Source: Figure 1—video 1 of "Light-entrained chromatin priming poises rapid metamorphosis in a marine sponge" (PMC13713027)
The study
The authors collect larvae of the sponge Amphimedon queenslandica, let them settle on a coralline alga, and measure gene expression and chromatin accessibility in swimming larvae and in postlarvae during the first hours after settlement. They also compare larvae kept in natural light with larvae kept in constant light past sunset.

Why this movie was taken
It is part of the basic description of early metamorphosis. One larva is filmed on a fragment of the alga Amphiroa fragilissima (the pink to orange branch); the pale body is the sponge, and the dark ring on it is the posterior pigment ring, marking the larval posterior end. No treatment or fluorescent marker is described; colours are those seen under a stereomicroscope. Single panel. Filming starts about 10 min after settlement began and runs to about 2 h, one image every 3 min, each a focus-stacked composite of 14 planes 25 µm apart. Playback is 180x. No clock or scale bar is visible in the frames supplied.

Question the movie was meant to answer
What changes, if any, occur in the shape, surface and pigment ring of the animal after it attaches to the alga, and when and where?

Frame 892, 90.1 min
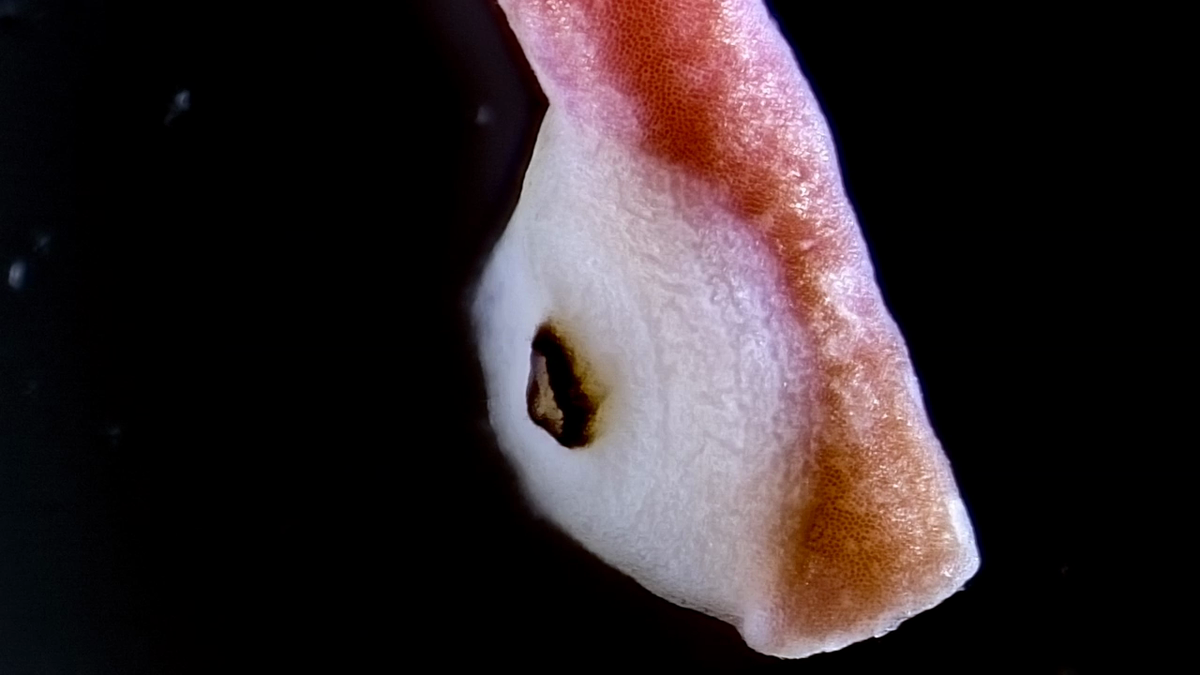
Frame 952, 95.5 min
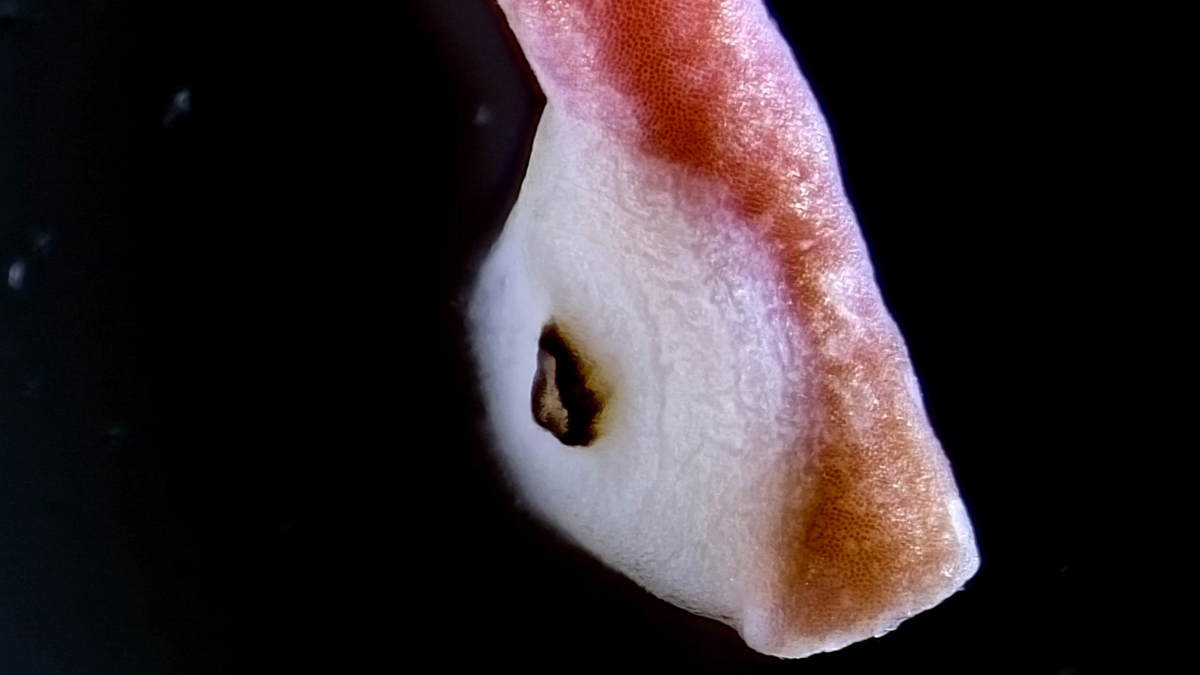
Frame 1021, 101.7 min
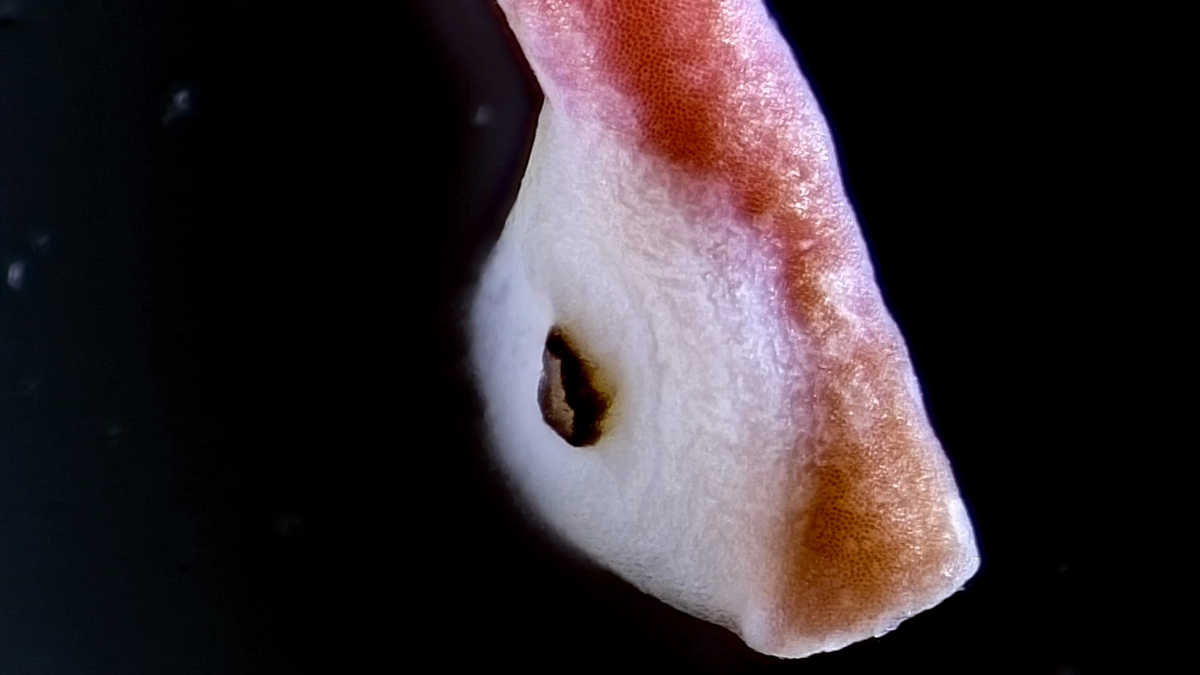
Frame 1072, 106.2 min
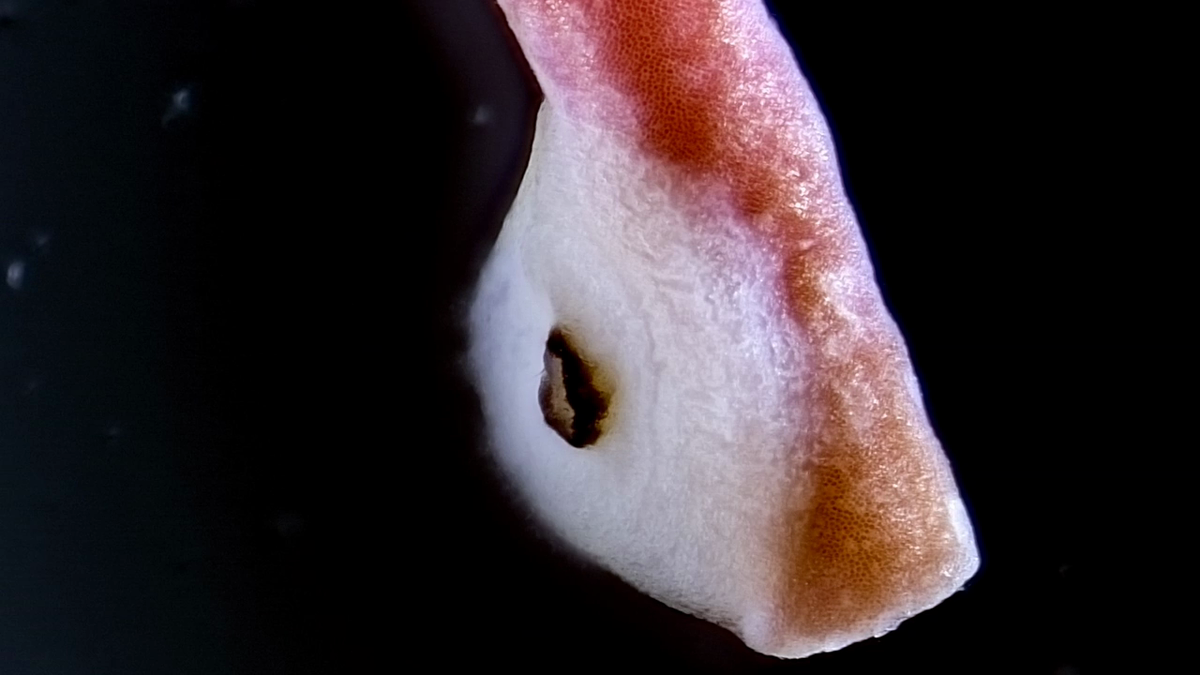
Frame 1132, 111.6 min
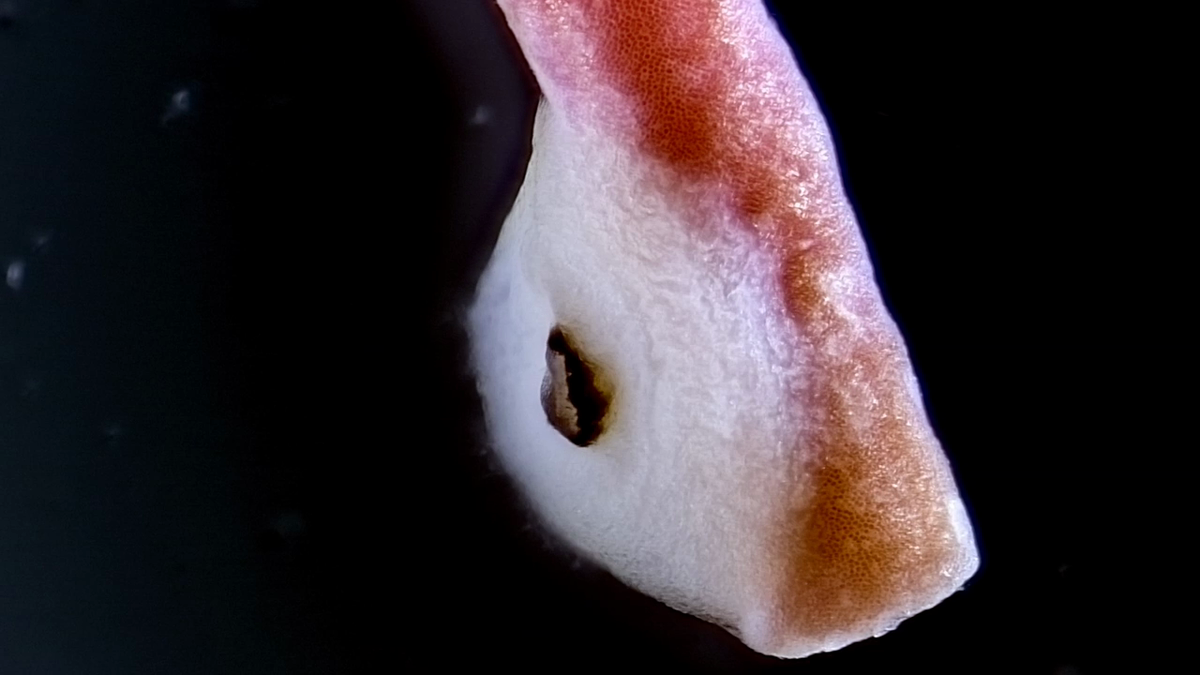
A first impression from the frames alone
The pigment ring fades on one side only. From about 90 to 120 min the free-side wall becomes thin, grey and partly translucent, while the body-side wall stays thick and black with a jagged inner border. The darkest area falls by about 30% (estimate from my notes) with little change in length. Ring resorption is a known part of metamorphosis, but a one-sided start is not described in the background. It could reflect local pigment-cell loss, pigment moving within cells, light or contact on one side, or unequal stretching. The free-side wall turning away is the main alternative.

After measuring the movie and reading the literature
Sponge larva's dark ring fades unevenly
In one sponge larva filmed after settling, the dark rear ring lost very dark area in all three parts measured between 88 and 118 minutes, and the side facing away from the alga lost most in proportion, much of which even fading of a thinner-looking wall could explain.

One animal was filmed, so nothing here is known to repeat. The tests that would settle the matter, a view down on the pole, more animals, unclipped images and cell labels, cannot be run. The source paper's figures could not be opened.

The pigment ring is a larval structure whose loss is a known part of metamorphosis. The reader proposed that from about 90 min it fades on one side only. The free-side change is there, but "only" is wrong. From 88 to 118 min the very dark area falls by a third. It falls in 3 of 3 parts of the ring: 94% on the wall facing away from the alga, 17% on the body-side wall, 40% at the ends. Three quarters of the lost area lies outside the free wall. These times cover 11 separate images, each repeated in the file.

The free rim lightens from about grey 10 to 59. All 5 of 5 image rows with a dark rim at 85 min are lighter at 118, with the upper ones first, though the lowest is still dark.

A simple test asks whether even fading would look like this. The free band is 4-10 px wide at 64-91 min and the body-side band 28-35, and the body side is clipped to black, so a partial loss there is hidden. Fading the 88-min image evenly to 0.6 of its optical density leaves 10%, 76% and 66% of very dark area on the free side, body side and ends; 6%, 83% and 60% were observed. Most of the apparent one-sidedness therefore needs no special cause. It does not explain everything: the same fading predicts a rim of about 30, not 59, and outer right sectors did not lose optical density.

That excess could be earlier loss on the free side, or a change in surface shape. Rim-to-border distance is unchanged within 1 px in 3 of 7 rows, larger in 2 and smaller in 2, and the ring's proportions shift by only about 3 degrees of apparent tilt, so rigid turning alone is unlikely. Local rolling or pale tissue covering the rim is untested and pale lumps do appear there. Haze alone is too weak.

What is seen is loss of darkness. Pigment resorption, cell death and any role of light or alga are untested. The nearest paper opened says the ring's pigment is disappearing by mat formation; another uses the start of ring resorption to score metamorphosis. Neither, in the passages read, mentions sides. What remains is an ordinary event with an unproven unevenness.

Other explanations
1. Truly earlier or greater pigment loss on the free side (about 0.2). For: the rim lightening exceeds even fading; order down the rim in 3 of 5 dark rows. Against: same areas nearly fit even fading; n = 1; no label.

2. Local rolling of the rim, or pale tissue covering it (about 0.2). For: pale lumps at the upper rim and a blurring outline; rim-to-border distance falls 4 px in 2 of 7 rows (y=380, 390) between 85 and 118 min; axis ratio falls from 0.60 at 93 min to 0.56, about 3 degrees of tilt if the ring were a flat circle. Against a rigid tilt as the whole cause: that distance is within 1 px in 3 of 7 rows and larger in 2; at y=400 it is 29 px at both times while the rim goes 8 to 49. Rolling and covering are untested.

3. Haze or lighting alone (under 0.05). For: background at far left rises to 17 grey. Against: dark water beside the animal rises only 0 to 8, the rim about 50; left-hand tissue stays at 180-189.

4. Unequal stretching: not separable here from 1.

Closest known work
Nearest: PMC4021757 (opened in part). Its Figure S1C legend says former posterior-ring pigmentation is still visible but disappearing at mat formation, seen from the top; it also reports apoptosis and phagocytosis of larval epithelium early in metamorphosis. Same: the ring's pigment disappears. Differs: no statement found on unequal loss or on timing within 2 h.

PMC5118744 (opened by keyword): beginning of pigment-ring resorption is one of three criteria for metamorphosis, scored at 24 h. No sidedness found.

PMC2000352 (opened by keyword): how the ring forms in the embryo, not its loss.

PMC4782300 and PMC3447736 (opened by keyword): nothing on ring loss found. Leys and Degnan 2002 not available.

Left as new: only the course of fading between 88 and 118 min in one animal, and an unproven excess on one side.

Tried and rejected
Strictly one-sided loss (3 of 3 parts lose). Haze alone. Rigid tilt alone. Purely even fading fits the areas but not the rim brightness; 3-px erosion of all dark edges gives 0.18/0.78/0.66 at <25 and 0.40/0.80/0.73 at <60, also only a rough fit. Early rim-thickness test was invalid, rim against black water. First segmentation failed. Two crops cut off the ring's top, not used. Fixed-angle profiles only indicative.

